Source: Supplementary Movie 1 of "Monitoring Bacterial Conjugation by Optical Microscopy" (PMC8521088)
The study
The authors attach fluorescent tags to three proteins that drive transfer of the conjugative plasmid R388 in Escherichia coli (the relaxase TrwC, the coupling protein TrwB and the secretion-system ATPase TrwK) and image them in donor cells with and without recipient cells.

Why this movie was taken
It belongs to the description of donor cells alone, with no recipients. The cells are E. coli MG1655 carrying R388 with TrwB fused at its C-terminus to mKate2 (a red fluorescent protein), expressed from its natural plasmid promoter. TrwB is an ATPase that helps pump plasmid DNA through the secretion channel. Single panel, greyscale; brightness is taken to be the mKate2 signal. Live cells were grown in M9 minimal medium and placed on agarose pads. The printed clock runs from 0 to 60 seconds over 13 frames, so about 5 s apart if evenly spaced. No scale bar; the exact microscope used for this movie is not stated.

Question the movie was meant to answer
Where is TrwB-mKate2 found within donor cells when no recipients are present, and does its distribution change over a minute?

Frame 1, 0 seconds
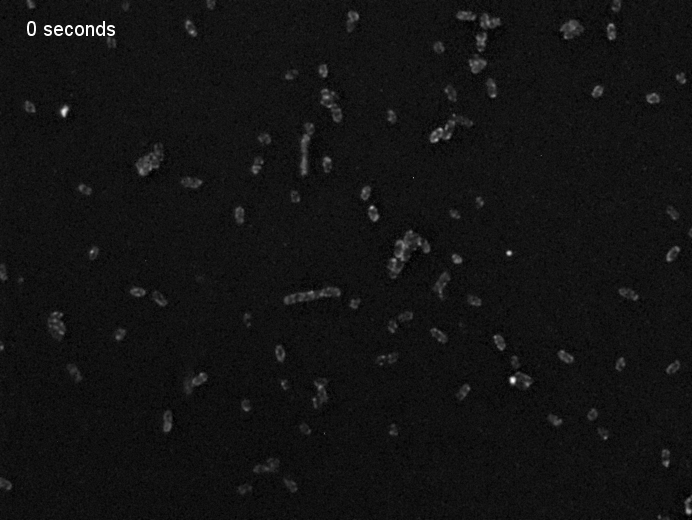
These E. coli donors carry R388 and already make TrwB, the coupling protein that links the plasmid to its export machine, although no recipient is present. In other work, TrwB is anchored in the inner membrane by its N-terminal helices, while its cytoplasmic ATPase domain assembles into hexamers [PMC12355425]. It connects the relaxosome, the relaxase TrwC on the nicked plasmid strand, to the type IV secretion channel and is thought to help pump the DNA out. The C-terminal mKate2 should therefore sit on the cytoplasmic side and report where TrwB is, but not whether it is pumping.

At the start, TrwB-mKate2 traces the cell edge around a dimmer interior in most donors, as expected for a membrane protein. The rim is uneven, with brighter patches along the sides or near the poles; these could be TrwB clusters, perhaps at secretion complexes, though noise also makes a weak signal patchy. The horizontal filament has a rim with patches along its length and looks like a long cell joined end to end to a shorter one, because signal crosses its width where its outline steps sideways. The vertical filament is narrower than the donors and has no dim interior, so it may not be a healthy donor with membrane TrwB. Visible donors vary modestly in brightness, as a natural plasmid promoter would allow; cells without signal would not be seen. The next minute tests whether the patches stay put or redistribute.

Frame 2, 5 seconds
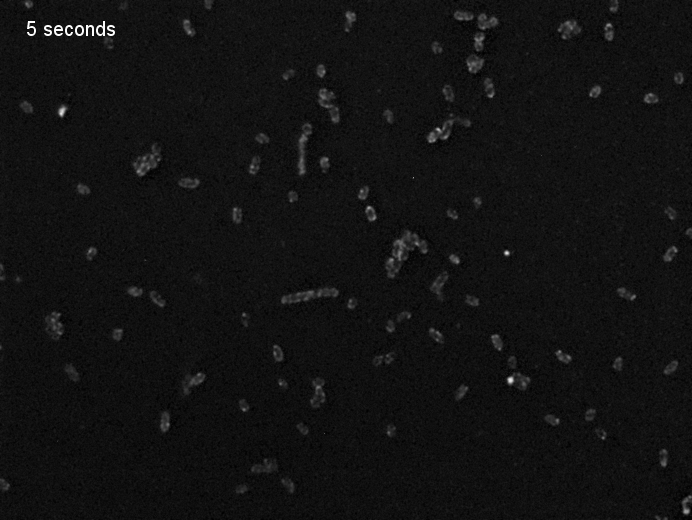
TrwB stays at the cell envelope over these five seconds, and part of its pattern within the rim changes while other parts hold. In the isolated pair of donors near the centre, the lower cell shows a more continuous ring around a dark interior, but its strongest TrwB-mKate2 is still at the pole facing the upper cell. The upper donor keeps a spot on its flank. The horizontal filament still carries patches along its whole length, but their relative brightness has changed.

Newly made protein cannot explain this, because mKate2 takes many minutes to mature. Lateral movement could: another inner-membrane protein in E. coli, MtlA, diffuses at about 0.02 to 0.07 square micrometres per second [PMC5627921], or roughly a micrometre in five seconds, so TrwB not held in place could shift this far. Exposure noise also makes a weak signal flicker, but the vertical filament is at least as bright and its pattern barely changes, so noise alone is unlikely to account for the donors' rearrangement. The whole field shifts together, so the cells themselves are not moving.

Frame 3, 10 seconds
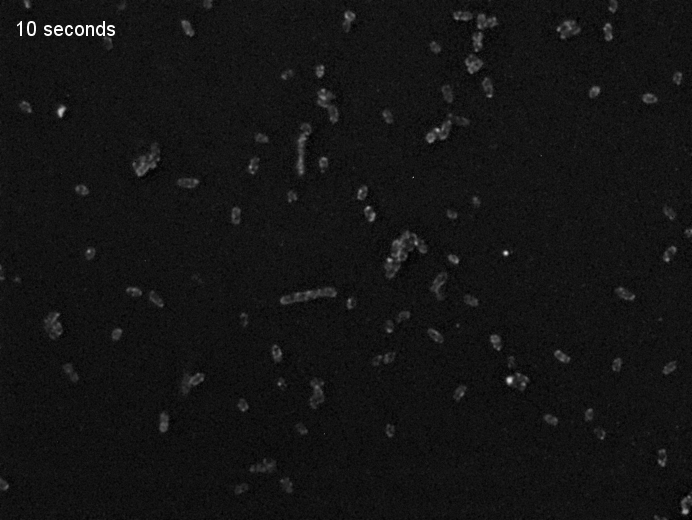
TrwB now seems to show two behaviours: some patches keep their place while other parts of the rim continue to change. In the isolated pair, the upper donor keeps its strongest TrwB-mKate2 patch on the same flank, and the small donor beside the vertical filament keeps its spot at the same pole. The lower donor loses its nearly continuous ring: its pole facing the upper donor stays brightest, a second patch strengthens toward the other end, and the sides weaken.

A recurring patch would fit TrwB held at a site, possibly a secretion complex, or a large, slow cluster, while the shifting signal would fit a pool diffusing in the membrane. Ten seconds is still a short test, and noise adds to the changes, though the equally bright vertical filament again stays much steadier than the donors. Bright spots where donors touch also persist, but there two envelopes lie side by side and their signals add, so they need not be clusters. Overall, TrwB remains at the envelope, with no consistent move toward poles or interior.

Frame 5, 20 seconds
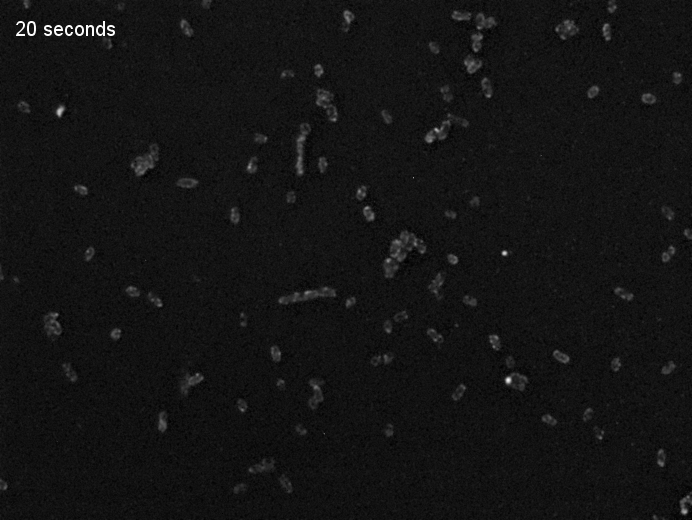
TrwB leaves one pole over these ten seconds while staying put elsewhere. The small donor to the right of the vertical filament had its strongest TrwB-mKate2 at one pole from the start; that patch fades through the interval and by 20 seconds the cell is more evenly outlined. The cell as a whole dims far less than the patch, so bleaching does not explain the loss; a cluster that dispersed, moved along the membrane or left focus would.

In the isolated pair, the upper donor still has its spot at the same site on its flank, which strengthens the case for TrwB being held or moving slowly there. The lower donor's outline is somewhat more even, but the pole facing the upper donor remains its brightest part, so only the contrast has fallen. The horizontal filament keeps patches along its length, which argues against a strictly polar TrwB site. Across donors there is no shared direction of change. Many look slightly dimmer, probably from mKate2 bleaching rather than TrwB loss, since seconds are short for degrading a membrane protein.

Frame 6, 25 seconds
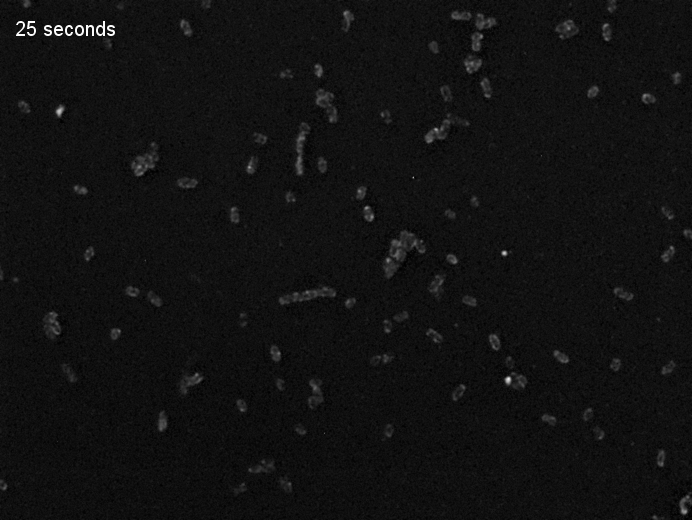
TrwB stays at the envelope, with several patches now holding their sites while others come and go. The donor just left of the vertical filament keeps a bright TrwB-mKate2 spot low on the same side, where it has been since 5 seconds, and the upper donor of the isolated pair still has its flank spot. The lower donor remains brightest at the pole facing the upper one, with a second patch on its side toward the far end. TrwB that was freely diffusing should have spread over much of a cell in this time, so some is probably held in place, perhaps at secretion complexes, or packed into large, slow clusters.

Elsewhere the pattern reshuffles: the donor to the left of the horizontal filament loses the polar spot it had at 20 seconds. Some very faint donors also break from outlines into dots, as expected when few photons are collected, so noise contributes most there. TrwB shows no shared drift toward poles or interior.

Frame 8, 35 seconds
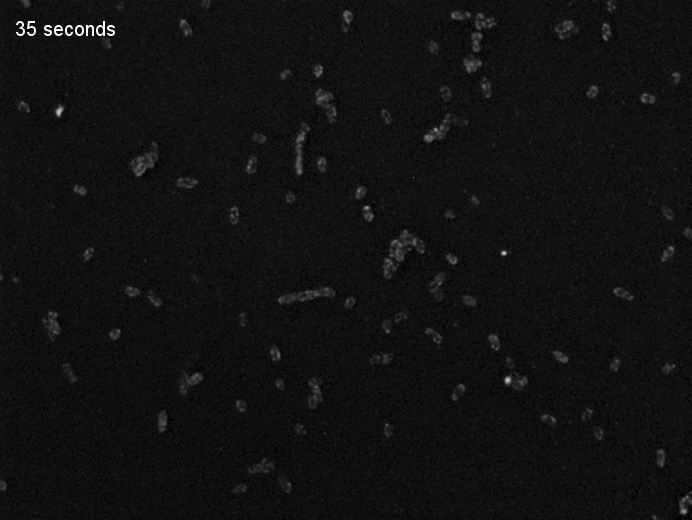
TrwB remains at the envelope, and over these ten seconds the clearest sign of local retention is in the lower donor of the isolated pair. Its TrwB-mKate2 stays concentrated at the pole facing the upper donor while the signal along its sides varies. A visible gap separates the two cells, so this is not two envelopes adding together. The same pole has been this cell's brightest part in every frame so far, which fits TrwB bound at a secretion complex, a slow cluster, or a pole that simply collects more of it.

The donor left of the vertical filament keeps its low flank spot, less intense but at the same site, and the upper donor of the pair keeps its flank spot. The small donor to the right of the vertical filament, which had become evenly outlined, gains a new patch on its flank rather than refilling its old pole. In the horizontal filament the patches rearrange strongly. TrwB therefore looks partly retained and partly mobile, with no common move toward poles or interior.

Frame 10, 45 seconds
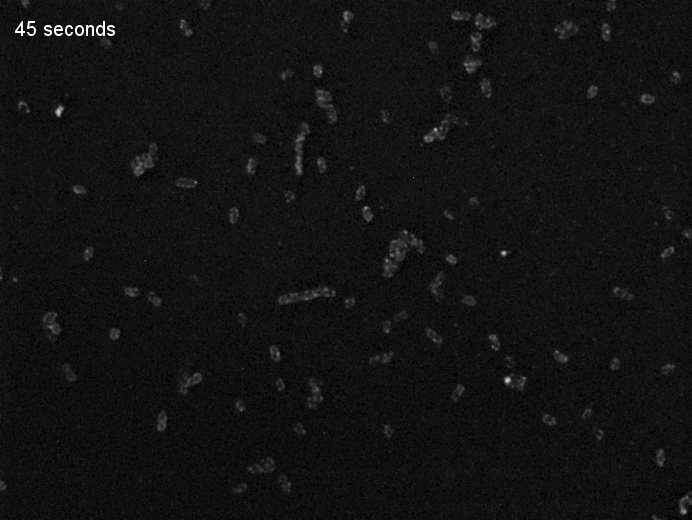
TrwB keeps its foothold at the pole of the isolated pair's lower donor. The TrwB-mKate2 patch facing the upper donor lasts through the first part of the interval and has weakened by 45 seconds, yet it is still the brightest part of that cell. A site that rises and falls in contrast without moving suits TrwB exchanging between a retained group and the surrounding membrane, or small changes in focus, better than a cluster that has dispersed. The upper donor's flank spot also weakens but remains at its site.

The horizontal filament shows TrwB along both long edges with a dimmer interior, and its patches change markedly: the bright site near its middle, prominent since the start, loses much of its contrast. The vertical filament hardly changes over the same interval, so noise alone does not explain this. One bright spot persists in the touching group above and to the right of the pair, but adjoining envelopes may add there. Across donors, TrwB stays at the envelope without a shared direction of movement.

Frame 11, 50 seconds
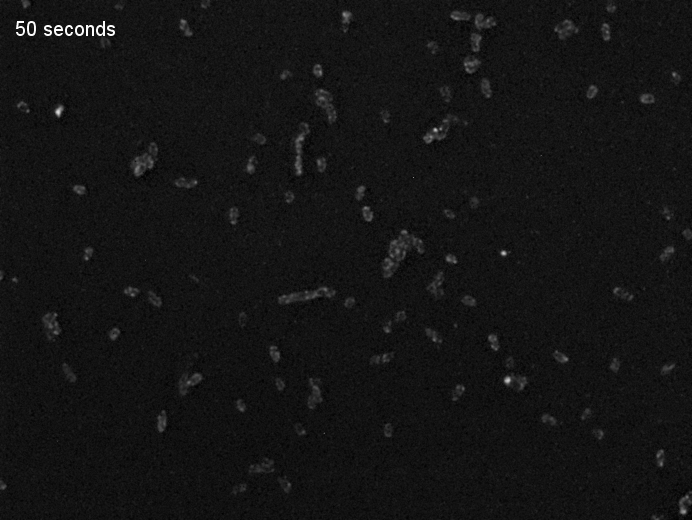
TrwB empties from one of its longest-held sites. The upper donor of the isolated pair had a TrwB-mKate2 spot on the same flank from the start, still visible though weaker at 45 seconds; now it is gone and the cell's signal lies in two broad areas toward its ends. The cell as a whole has not dimmed with it, and the neighbouring donor keeps its own polar patch, so neither bleaching nor a loss of focus across the field explains this. The cluster probably broke up or moved along the membrane, though a small tilt of this one cell could also take it out of view. TrwB at that site was thus retained for tens of seconds, not permanently.

The lower donor is still brightest at the pole facing the upper one, with less contrast than before. The donor left of the vertical filament keeps its signal concentrated low on the same flank. The bright spot in the touching group above and to the right of the pair also persists. The horizontal filament keeps TrwB along its length, and donors show no shared redistribution.

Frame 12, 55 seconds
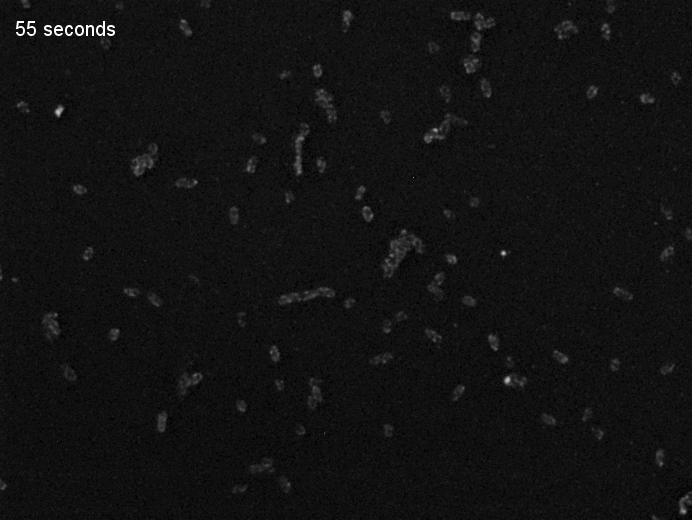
TrwB stays in the envelope, and the sites that have held it longest mostly still do. In the touching group above and to the right of the isolated pair, the intense TrwB-mKate2 point dims somewhat but remains at the same place and well above its neighbours, so this is no more than a modest fluctuation in one frame. The donor left of the vertical filament still has its patch low on the same flank.

In the isolated pair, the upper donor keeps the arrangement it took up at 50 seconds, with signal toward its two ends and none of its former flank spot, so that loss was not a single-frame flicker. The lower donor is nearly evenly outlined, with its facing pole and the opposite end about equally bright. The horizontal filament's patches are separated by a dimmer stretch in its longer part, but one frame cannot show whether that is a forming division site or flicker. Donors share no net redistribution.

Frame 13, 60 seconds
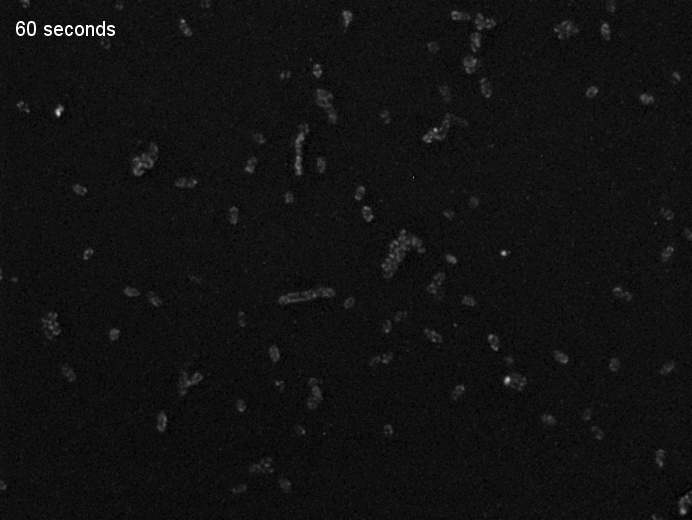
TrwB ends the minute where it began, in the donor envelope, partly rearranged and partly held in place. In the touching group above and to the right of the isolated pair, the TrwB-mKate2 point is still compact at its original site. It has dimmed less than the cells around it, so it stands out more than at the start; overlapping envelopes alone should bleach in step with their cells, which makes a retained cluster more likely. The pair's lower donor is again brightest at the pole facing the upper one, while the upper donor has not regained its flank spot.

The horizontal filament now has TrwB along both long edges across the stretch that was dim at 55 seconds, so that gap was probably flicker rather than a forming division site.

Over the minute, donors without recipients show no lasting shift of TrwB toward poles or interior. Within each rim, much of the pattern changes over roughly 10 to 15 seconds, and a weaker part lasts tens of seconds or more. This fits a mobile membrane pool plus longer-lived sites; noise adds to the flicker but does not account for all of it. Location alone cannot show whether TrwB is pumping DNA.

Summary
TrwB is the inner-membrane coupling protein that, in other work, connects the relaxase and its bound plasmid strand to the R388 secretion channel. These donors already make it without recipients. At 0 s TrwB-mKate2 outlines most cells around a dimmer interior, with brighter patches along sides and near poles. Through 60 s it stays peripheral while the patches partly rearrange. Some sites last: the isolated pair's lower donor is brightest at one pole in nearly every frame, the donor left of the vertical filament keeps a flank patch from 5 s on, and the touching group above and to the right of the pair keeps one bright point throughout. Others are lost: the small donor right of the vertical filament loses its polar patch between 10 and 20 s, and the pair's upper donor loses its flank spot between 45 and 50 s. TrwB diffusing in the membrane with retention at some sites would explain this; noise adds flicker. Donors dim by roughly 30% over the minute, probably because mKate2 bleaches; new synthesis and maturation are too slow to reshape the pattern.

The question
Without recipients, TrwB-mKate2 lies mainly at the donor envelope, unevenly around the rim and not confined to the poles. Its overall location does not change over the minute, with no shared move toward poles or interior. Overexpressed TrwB-GFP was likewise mostly around the whole membrane after 4 h of induction, but at a single pole after 20 h [PMC7431656], so expression level and time may matter. Its fine pattern does change. In 46 separate donors, the uneven part of each cell's pattern correlates about 0.5 between frames 5 s apart, about 0.3 after 20 s and 0.2 after 60 s, and not at all between different cells. Part of the pattern therefore turns over in 10 to 15 s and part lasts, although a tilted cell would also look lastingly uneven. Noise alone does not explain the turnover, because equally bright static objects fluctuate only about half as much. Diffusion, blinking of a few molecules and small focus changes remain possible, and no recipient-containing control is shown here.

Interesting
First, some patches stay at one site for tens of seconds. Another E. coli inner-membrane protein diffuses at about 0.02 to 0.07 square micrometres per second [PMC5627921], so a free pool should cross a cell in that time. TrwB may be held at secretion complexes, or form large, slow clusters. I am confident of the persistence, but not of the cause. Co-imaging TrwB with a labelled channel protein, in channel-deletion mutants too, would test this. In Agrobacterium, type IV secretion foci are spaced around the cell edge [PMC3408489].

Second, the touching group's bright point fades less than its neighbours, so overlapping envelopes alone are unlikely. Confidence in a cluster is moderate; a membrane dye or single-molecule tracking could check it. The horizontal filament also keeps signal across its width at one place, probably a septum or the touching ends of two cells.

Third, the vertical filament is narrow, has no dim interior, keeps its pattern and loses only about a tenth of its signal, so it does not behave like donor membrane TrwB. A few compact objects are also much brighter than typical rims and keep their shape. They could be dying cells, aggregated fusion protein, minicells or fluorescent debris. Their persistence is clear, their identity unknown. Phase contrast, DNA and viability stains, and a plasmid-free control would help.

